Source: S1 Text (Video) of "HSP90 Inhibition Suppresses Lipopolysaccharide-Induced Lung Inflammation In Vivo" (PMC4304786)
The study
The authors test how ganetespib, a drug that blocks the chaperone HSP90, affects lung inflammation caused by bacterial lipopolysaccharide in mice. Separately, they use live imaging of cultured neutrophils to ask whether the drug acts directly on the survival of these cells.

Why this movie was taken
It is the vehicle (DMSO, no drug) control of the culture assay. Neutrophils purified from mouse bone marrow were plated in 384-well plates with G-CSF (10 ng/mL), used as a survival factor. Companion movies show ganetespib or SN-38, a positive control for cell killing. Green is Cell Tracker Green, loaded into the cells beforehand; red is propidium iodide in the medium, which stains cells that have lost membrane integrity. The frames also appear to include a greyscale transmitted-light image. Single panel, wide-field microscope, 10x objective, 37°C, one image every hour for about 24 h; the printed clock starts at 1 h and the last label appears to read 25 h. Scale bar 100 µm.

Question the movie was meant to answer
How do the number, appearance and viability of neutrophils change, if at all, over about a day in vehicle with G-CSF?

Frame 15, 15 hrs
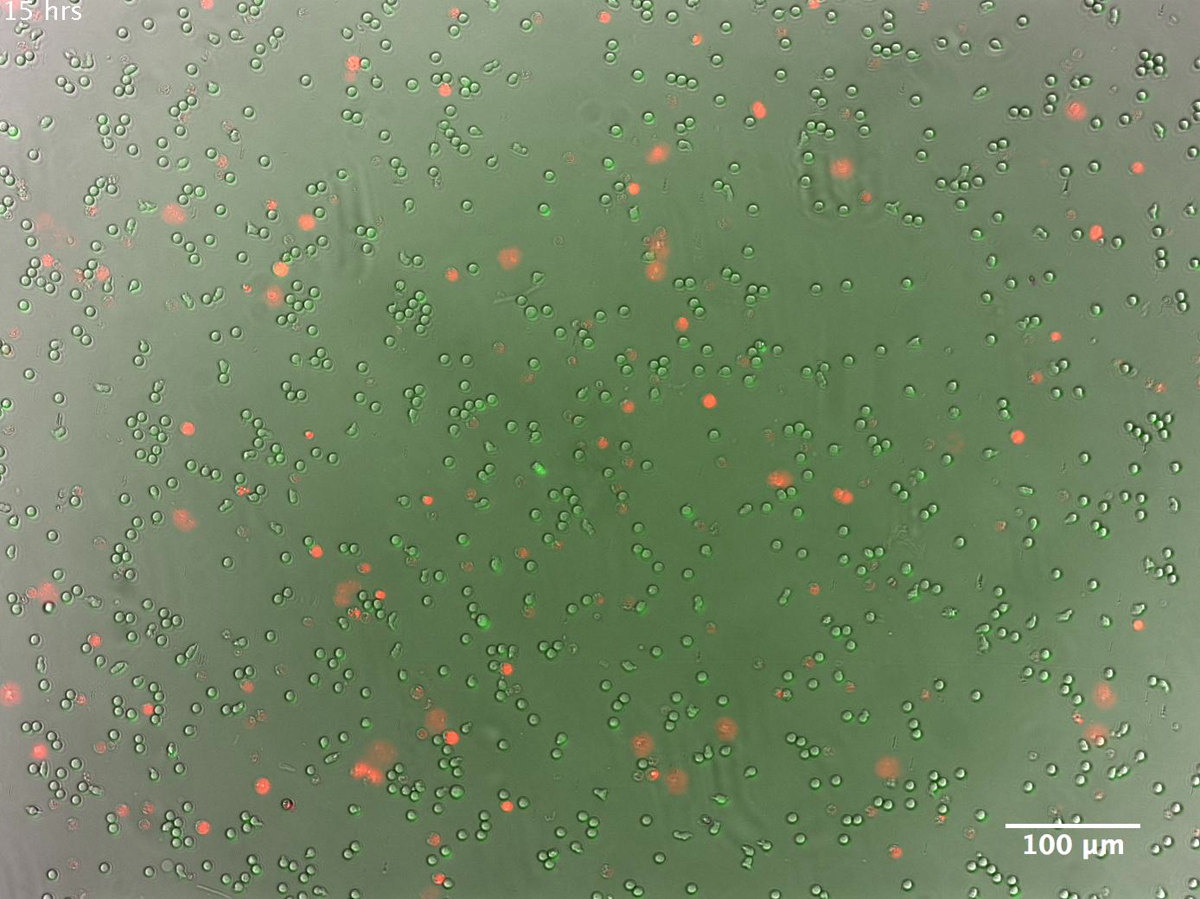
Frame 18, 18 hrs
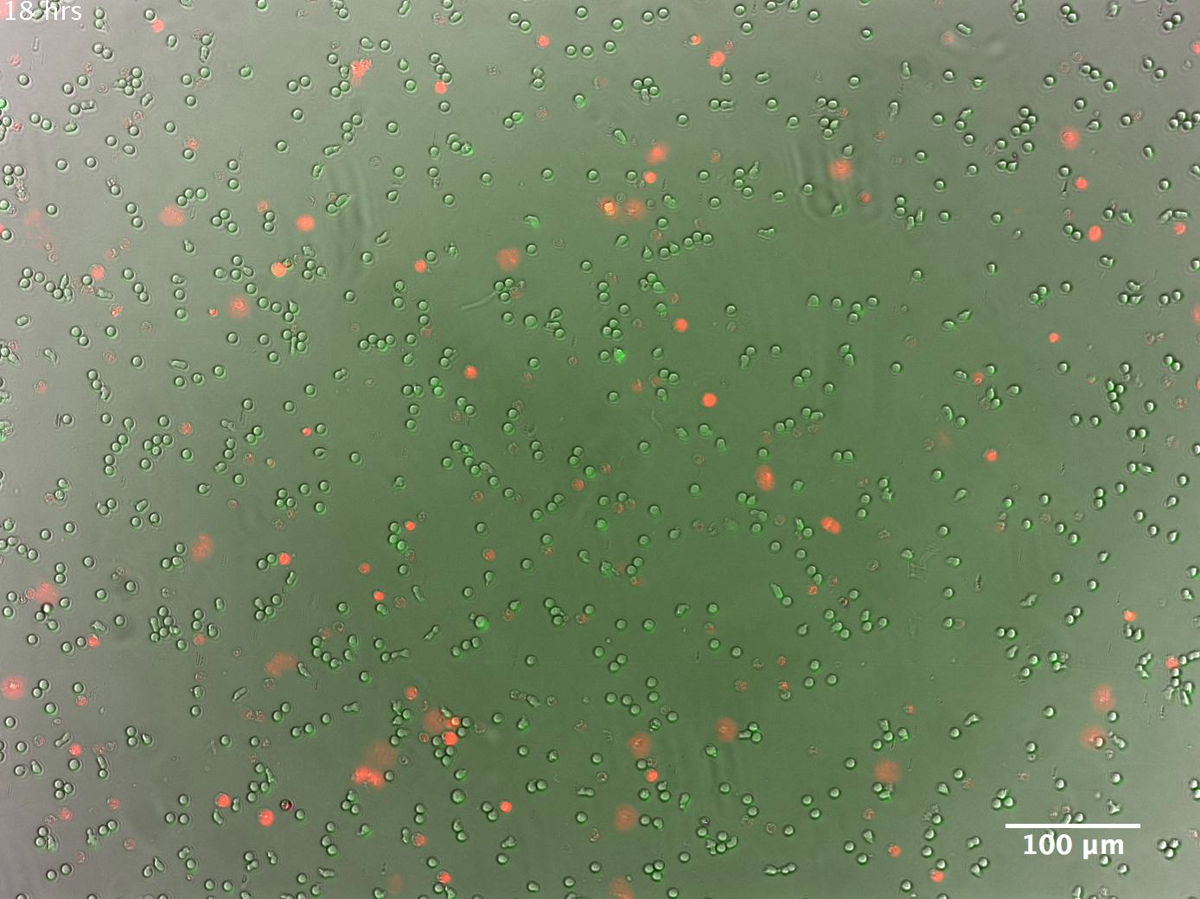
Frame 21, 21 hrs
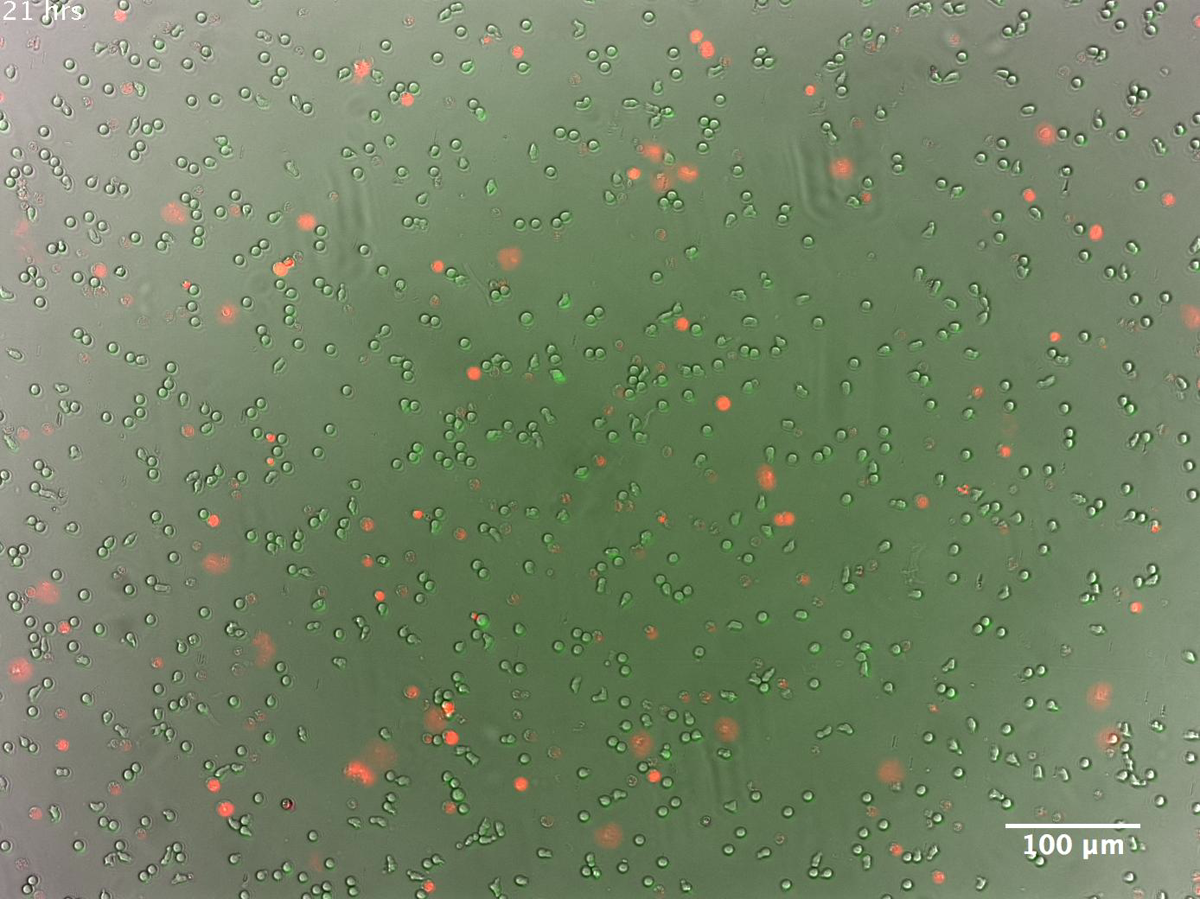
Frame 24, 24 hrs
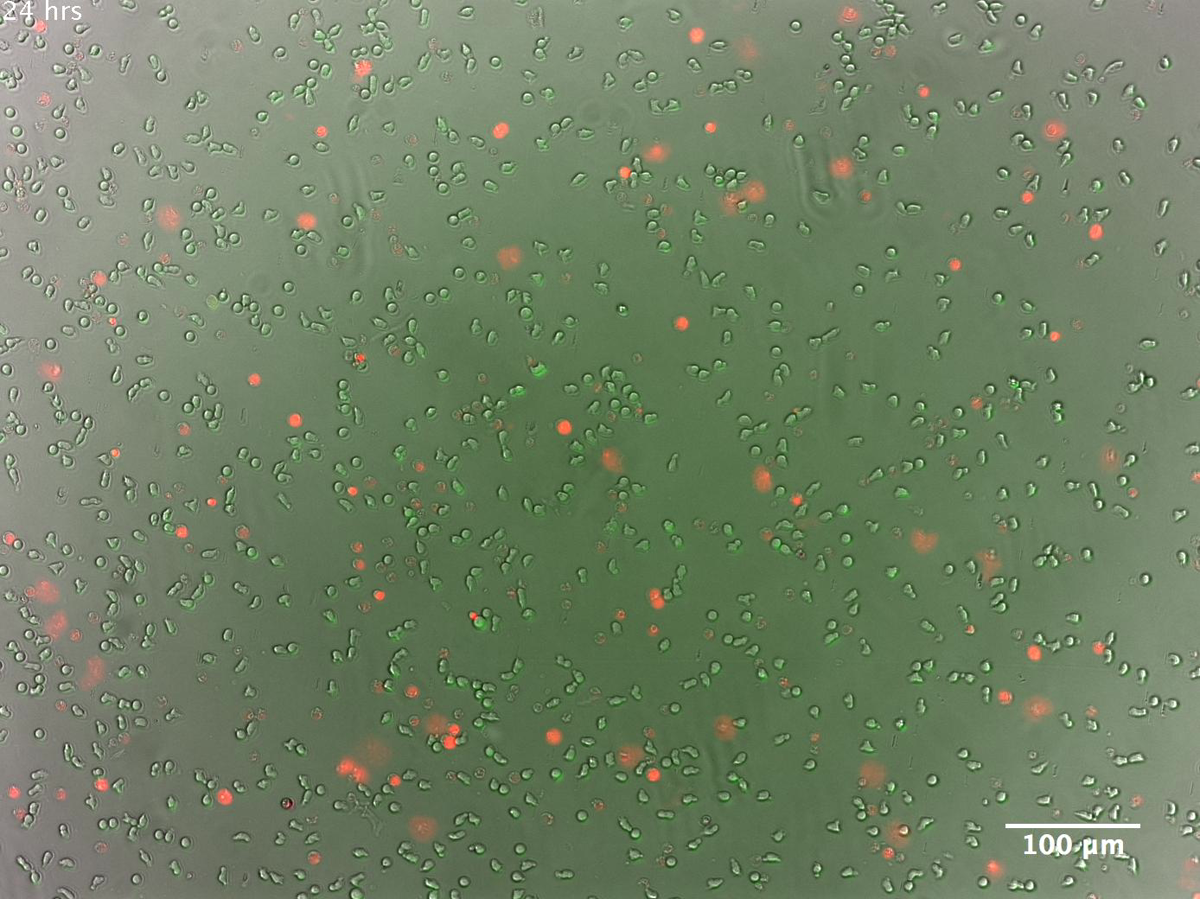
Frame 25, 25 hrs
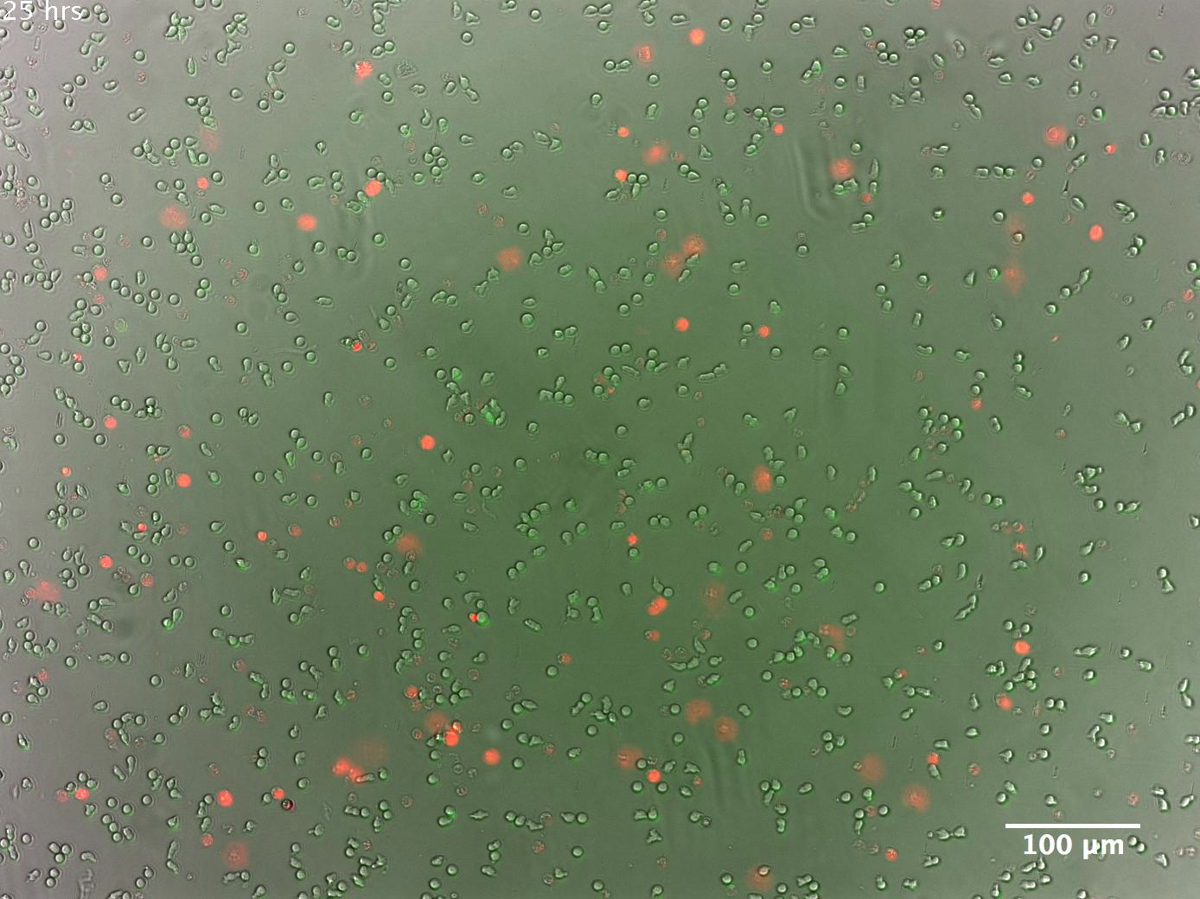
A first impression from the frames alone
Near-synchronous, partly reversible shape switch in the living population. Seen: most intact cells are round at 22 h, elongated, tapered or angular forms predominate at 23 h, and many cells are round again by 25 h, with no surge in propidium iodide-positive bodies. A milder rise in irregular outlines precedes it at 20-21 h. Known: neutrophils polarise within minutes of a chemoattractant and round up when it fades or receptors desensitise. Inference: a shared cue, such as LTB4 relay or products of accumulated dead cells crossing a threshold, polarised the population. A brief temperature or medium disturbance is the main alternative. The background predicts survival or death, not a collective behavioural switch a day after plating.

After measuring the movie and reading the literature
Neutrophils' brief shape change, possibly a disturbed well
In one control well living neutrophils became less round together at 23 hours (122 of 262 elongated, up from 82 of 255) and partly recovered, on the same frame as a drop in background red light, so a disturbance of the well is the likeliest but untested trigger.

What caused this cannot be tested from the files: there is no environmental log, no plate map and only hourly images. The event itself is seen in one well.

The first reader saw something real. Among isolated, dye-excluding neutrophils, elongated cells rise from 82 of 255 at 22 h to 122 of 262 at 23 h, stay at 114 of 252 and fall to 67 of 211 at 25 h. Strictly round cells drop from 0.38 to 0.20 and recover only to 0.30. Tapered and angular outlines are plain by eye. PI-positive bodies keep their shape, and blurring the 22 h frame does not mimic the jump, though cell contrast dips slightly at 23 h.

The change is a pulse on a slope. Living cells become gradually more elongated from about 10 h, and the same climb appears in 3 of 3 other testable wells, reaching 0.48-0.49 by 25 h. The sharp step appears in none of those three. The SN-38 well has too few survivors to judge.

What accompanies the step is a physical signal. Between 22 and 23 h the diffuse red background falls by 2.0 grey levels here and by 4.1 in the SN-38 well, and in neither case do static PI-stained corpses dim. The other three wells show no such fall. Polarising cells cannot explain the drop in a well of dead cells. I infer a disturbance of volume, meniscus, lid or plate that briefly polarised cells already inclined that way. Evidence against: a single responding well; a coincidence found after looking; a red step that persists while shape recovers; and a transmitted-light drift that is gradual, starts at 21 h and is not shared by the SN-38 well.

A self-made chemical signal is less likely but open. Cells near dead bodies are not more elongated, and the ganetespib well, with more dead bodies, has no step. Yet elongation was uneven across the field at 22 h, and a fast front would be missed. LTB4-bearing exosomes polarise resting neutrophils, so the shape change itself is ordinary.

The paper scores PI positivity only; Fig 4B is smooth in vehicle, and keyword searches found nothing on living-cell shape. The event is unreported, but a culture disturbance is its best reading, so I score it low. The slow climb is the sounder observation.

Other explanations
Self-generated chemical cue (LTB4 relay or dead-cell products), about 18%. For: field-wide and transient; neutrophil exosomes carrying LTB4 polarise resting neutrophils; at 22 h, before the step, elongation was uneven (left/middle/right 0.26/0.33/0.38; top/middle/bottom 0.21/0.35/0.40), which could be an early gradient. Against: by distance to PI+ bodies, near/mid/far is 0.44/0.47/0.49 at 23 h and 0.21/0.38/0.37 at 22 h, so nearer cells are not more elongated; no PI surge; no step in S2, which has about twice the PI+ bodies. It does not explain the red step in S3. Hourly sampling cannot exclude a fast front. No receptor or enzyme was tested.

Plate-wide temperature or CO2 change, about 10%. For: shape can be perturbed. Against: 0 of 3 other testable wells step. That is weak if they were imaged in another run, and S4 and S5 were already near 0.45.

Chance fluctuation on the ramp, about 9%. For: one well; S2 fluctuates by up to 0.11. Against: p=0.0009 and agreement of three shape measures.

Focus or segmentation artefact, about 3%. For: the contrast drop at 23 h. Against: blur test, PI+ shape control, direct view.

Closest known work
Nearest: PMC8262914 (passages opened): LTB4-containing neutrophil exosomes rapidly polarise and attach resting neutrophils. Same: neutrophil shape change, possibly by a neutrophil-made cue. Differs: exosomes were added; no spontaneous event at a day. 
PMC8866851 (passages opened): density-gradient-purified human neutrophils show more unstimulated polarisation; blebbed or elongated scored after 3 min. Same: shape as activation readout and gradient purification. Differs: fresh human cells, no long time course. 
PMC12593794: agonist-induced shape change, flow cytometry. 
PMC6736848: G-CSF alone not chemotactic but primes; Transwell, no shape series. 
PMC7372224: LTB4 swarming on necrotic tissue in zebrafish; directed clustering. 
What is left as new: only the timing, a one-well transient on a day-long ramp. Nine searches of open titles and abstracts found no report of either; that is a limited search.

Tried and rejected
Focus loss as the main cause. Dead-cell proximity as trigger: no excess near PI+ bodies. Travelling front: thirds uniform at 23 h, but uneven at 22 h and at 25 h (top/middle/bottom 0.22/0.44/0.25), so not excluded. Red lamp or gain change: PI+ objects constant. S3 elongated fractions, including an apparent +0.19 step at frame 23 in the loose filter, are dominated by dead ghosts; with a stricter filter 13-14 cells give 0.15->0.29, too few to use either way. Checks gave no result (import error; empty script).

